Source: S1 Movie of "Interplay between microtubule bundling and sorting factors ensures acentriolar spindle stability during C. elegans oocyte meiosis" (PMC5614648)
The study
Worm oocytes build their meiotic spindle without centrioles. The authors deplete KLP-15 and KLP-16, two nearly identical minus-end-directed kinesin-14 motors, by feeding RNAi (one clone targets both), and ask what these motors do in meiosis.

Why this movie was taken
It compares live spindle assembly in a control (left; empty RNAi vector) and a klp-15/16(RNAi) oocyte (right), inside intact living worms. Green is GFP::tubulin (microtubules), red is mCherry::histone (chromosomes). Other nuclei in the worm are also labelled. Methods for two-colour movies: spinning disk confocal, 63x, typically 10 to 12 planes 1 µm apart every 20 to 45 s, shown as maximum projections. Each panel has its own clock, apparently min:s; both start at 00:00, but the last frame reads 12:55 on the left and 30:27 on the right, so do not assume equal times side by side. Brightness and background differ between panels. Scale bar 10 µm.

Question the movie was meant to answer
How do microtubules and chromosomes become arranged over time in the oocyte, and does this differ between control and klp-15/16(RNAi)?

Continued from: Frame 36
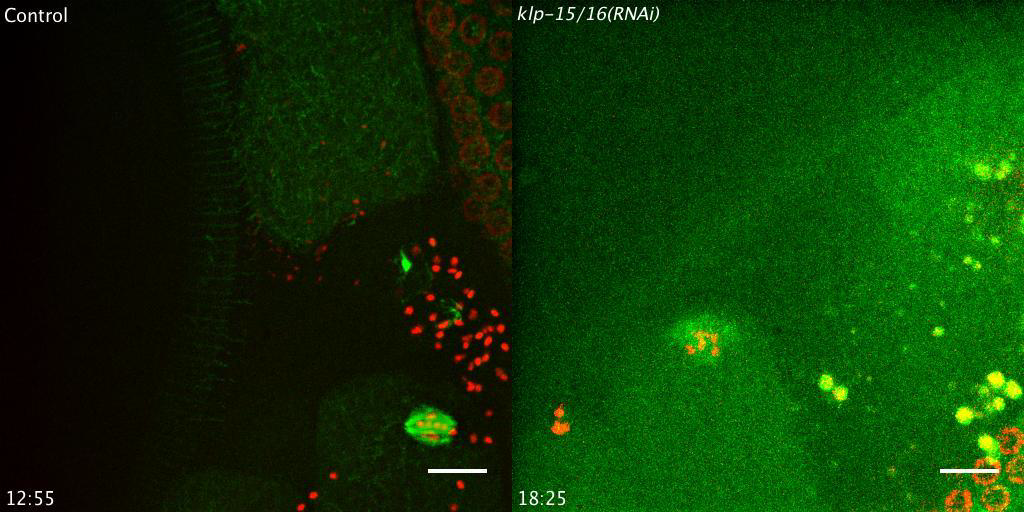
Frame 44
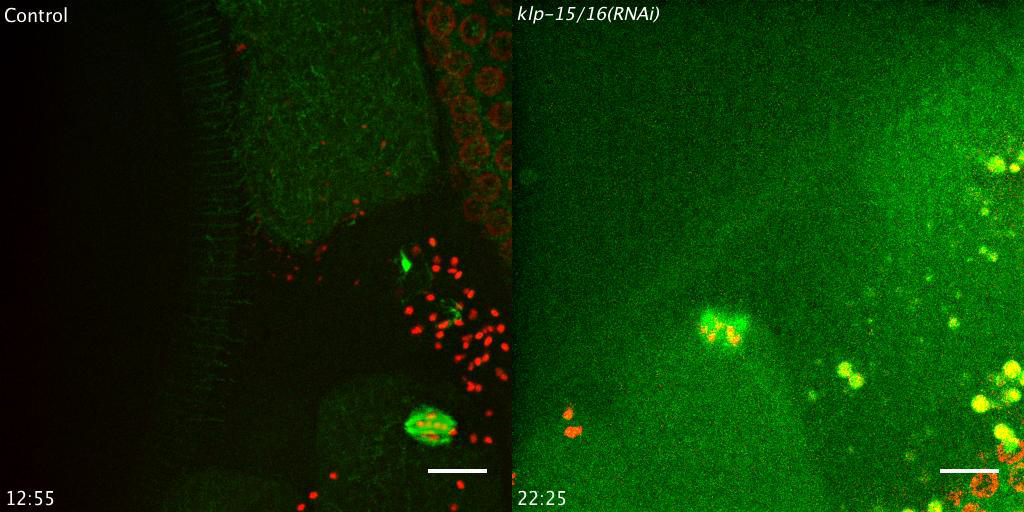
The klp-15/16(RNAi) oocyte is now condensing its microtubules, after many minutes as a loose cloud. The broad dome narrows gradually from about 19:55 and becomes clearly denser from about 20:55, shrinking from roughly 12 to 10 µm across. Because the chromosomes stay visible throughout, focus alone is an unlikely explanation. Another crosslinker or motor is probably compacting the array without KLP-15/16, perhaps as the cell cycle moves toward anaphase.

The chromosomes first lie toward the array's inner side, with most tubulin toward the cortex, and by 22:25 are nearly centred in it. From 20:55 the array's cortical side is split into two lobes, most clearly at 21:25 and 22:25, when the chromosomes fall into two groups beneath them. The lobes last more than a minute, so microtubules may be gathering at two broad sites. The chromosome groups remain close and no tapered poles are visible, so this is not clear separation.

The two tubulin-poor histone bodies at the second cell's edge move slightly apart. They are not that cell's meiotic chromosomes, which are barely in view, so this says nothing about segregation there. The control remains at 12:55.

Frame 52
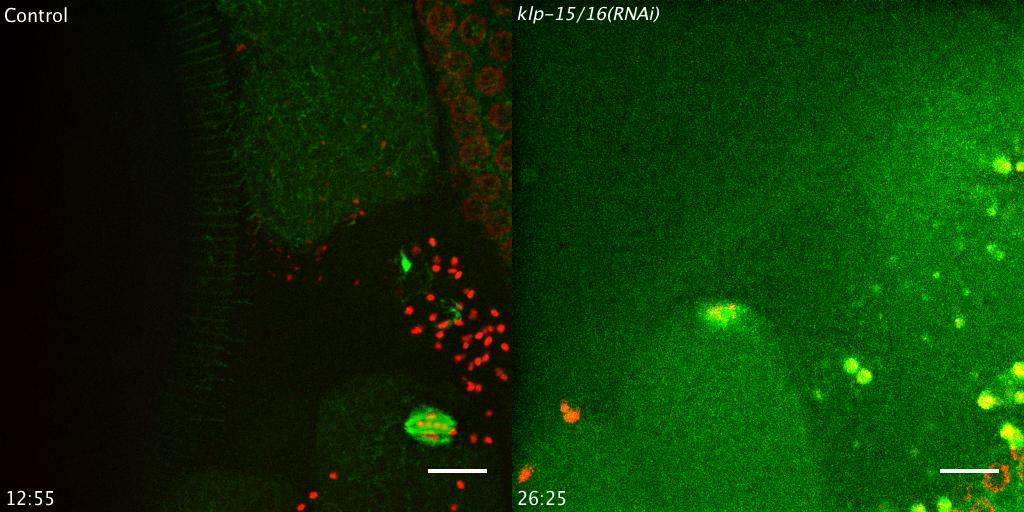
The klp-15/16(RNAi) oocyte goes on compacting its microtubules and then flattens the array against its cortex. The two lobes seen at 22:25 blur by 22:55 and are lost by 23:25, so they did not mature into poles or an obvious separation. By 24:25 the array is a dense, rounded body with chromosomes embedded in it, some in short columns running from the cortical to the inner side. Tubulin is densest around 24:55; the array then thins from about 8 to 5 µm deep and narrows slightly, becoming a weaker, lens-shaped cap by 26:25. The histone shifts from the array's centre toward its cortical side.

Microtubules are probably being lost or rearranged as the chromosomes move toward the cortex, perhaps in a disordered anaphase. The columns could be bivalents stretched or splitting toward and away from the cortex, but no gap opens and no two sets separate. Turning or a focus shift could also flatten and dim the array. Compaction without KLP-15/16 has therefore not produced a lasting bipolar spindle.

Near the second cell, a compact, tubulin-poor histone body re-enters view where its chromosomes had left, so it is probably that set, now without its earlier tubulin. The pair of bodies at the cell's edge merges in outline again. The control remains at 12:55.

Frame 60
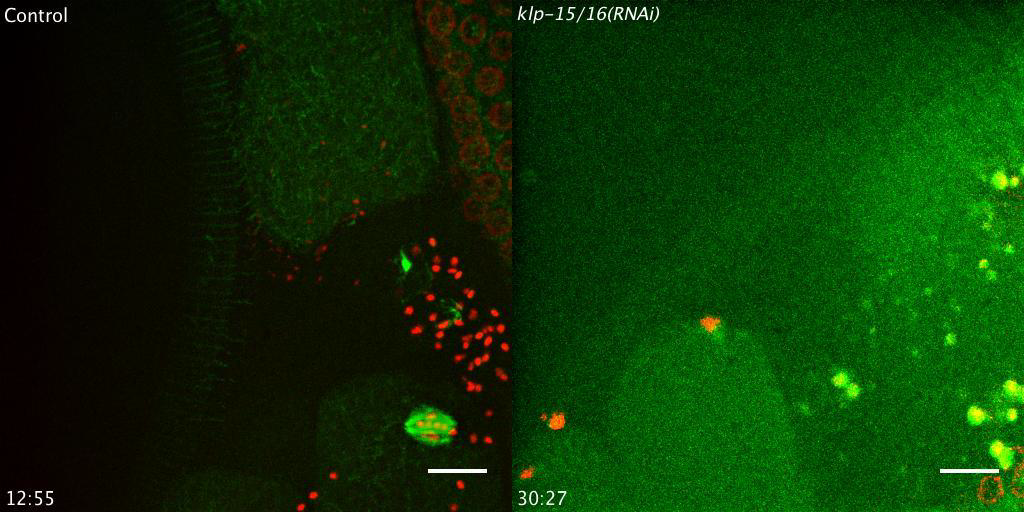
The klp-15/16(RNAi) oocyte is dismantling its microtubule array while its chromosomes pack together at the cortex. The lens-shaped cap shrinks by 26:55, and by 28:27 little tubulin remains around the histone. By 30:27 the chromosomes form one compact mass roughly 3 to 4 µm across at the oocyte's tip, with only a faint trace of tubulin on its inner side. Because the histone stays bright and the cytoplasmic tubulin level is steady, real microtubule loss now explains the earlier dimming better than focus or turning.

This is probably meiotic exit or a late, failed anaphase: the cell cycle seems to advance without a bipolar spindle. No second chromosome set or polar body is visible, but sets overlapping along the line of sight, or one outside the imaged planes, cannot be excluded, so retention of all chromosomes is not shown.

The body that probably holds the second cell's chromosomes also remains compact and tubulin-poor. That cell lost its tubulin soon after it condensed, at about 09:20 to 11:25, so it may have reached this state earlier. The control remains at 12:55: it built a bipolar spindle, but its own segregation was not recorded for comparison.

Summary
C. elegans oocytes build spindles by forming microtubules around their bivalents, then sorting them into poles without centrioles. At 00:00 neither oocyte has a spindle; the nuclear envelope becomes permeable by about 00:45 in the klp-15/16(RNAi) oocyte and by about 01:25 in the control. The control bundles microtubules into a cage about 9 µm across by 02:55, inside the larger former nuclear space, then remodels it (03:25–04:55) into a tapered oval by 05:55 and aligned bundles by 06:25. Its poles focus unevenly, and it is clearly bipolar by 10:55, about 12 µm long, with bivalents near the middle. By 12:55, its last time point, the spindle has shortened to about 9 µm, probably before anaphase.

The klp-15/16(RNAi) oocyte first gathers tubulin in a hollow shell of similar size (02:07–03:07), but without distinct bundles. The shell fills and falls inward by 04:37, and tubulin later spreads as a diffuse cloud without stable poles. Its bivalents shift between clusters, rows and rings while ovulation appears to proceed. The cloud condenses from about 20:55, is two-lobed until about 22:55, and flattens by 26:25. By 28:27 most tubulin is gone, and by 30:27 the chromosomes form one compact cortical mass.

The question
The movie answers partly. Arrangement clearly differs between these two oocytes: the control passes from cage (02:55–04:25) to bipolar spindle (10:55), whereas klp-15/16(RNAi) passes from an unbundled shell (02:37) to a collapsed cluster (04:37) and a cloud (14:25). This supports a need for KLP-15/16 in bundling microtubules and forming poles, but not in starting or placing microtubules around chromosomes. Independent klp-15/16 null oocytes likewise show weak cage bundles and a ball-like array without obvious bipolarity (PMC7328010). Higher background could hide fine fibres, but not a spindle like the control's. Segregation remains unresolved: the control stops at 12:55, and the single mass at 30:27 could hide overlapping sets. One oocyte per condition cannot show how general this is.

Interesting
1. The klp-15/16(RNAi) array compacts late (about 20:55–24:55). A second cell in the field does the same earlier, condensing its tubulin by about 09:20 and losing most of it by 11:25. Another crosslinker may become active near anaphase; the PRC1 homologue SPD-1 is a candidate, since it joins oocyte spindles only in anaphase (PMC8963883). The compaction is fairly certain, its cause speculative. Co-depleting SPD-1 while imaging an anaphase marker would test this.

2. Microtubules then disappear and the chromosomes pack into one mass, suggesting that the cell cycle advances without a bipolar spindle. Microtubule loss is likely; failed segregation is only possible. Other klp-15/16(RNAi) oocytes filmed in this study do separate their chromosomes with microtubule bundles between them, and segregation failed in 60% of null oocytes elsewhere (PMC7328010). Later imaging with a membrane marker and a separase or cyclin B reporter could time meiotic exit and show whether polar bodies form.

3. Bivalents repeatedly form rosettes and rows without visible bundles, and the second cell also forms a ring. Sparse microtubules might push or tether them, or the clusters may simply turn. Confidence is low. Three-dimensional tracking of each bivalent, with and without acute microtubule depolymerisation, would distinguish these.

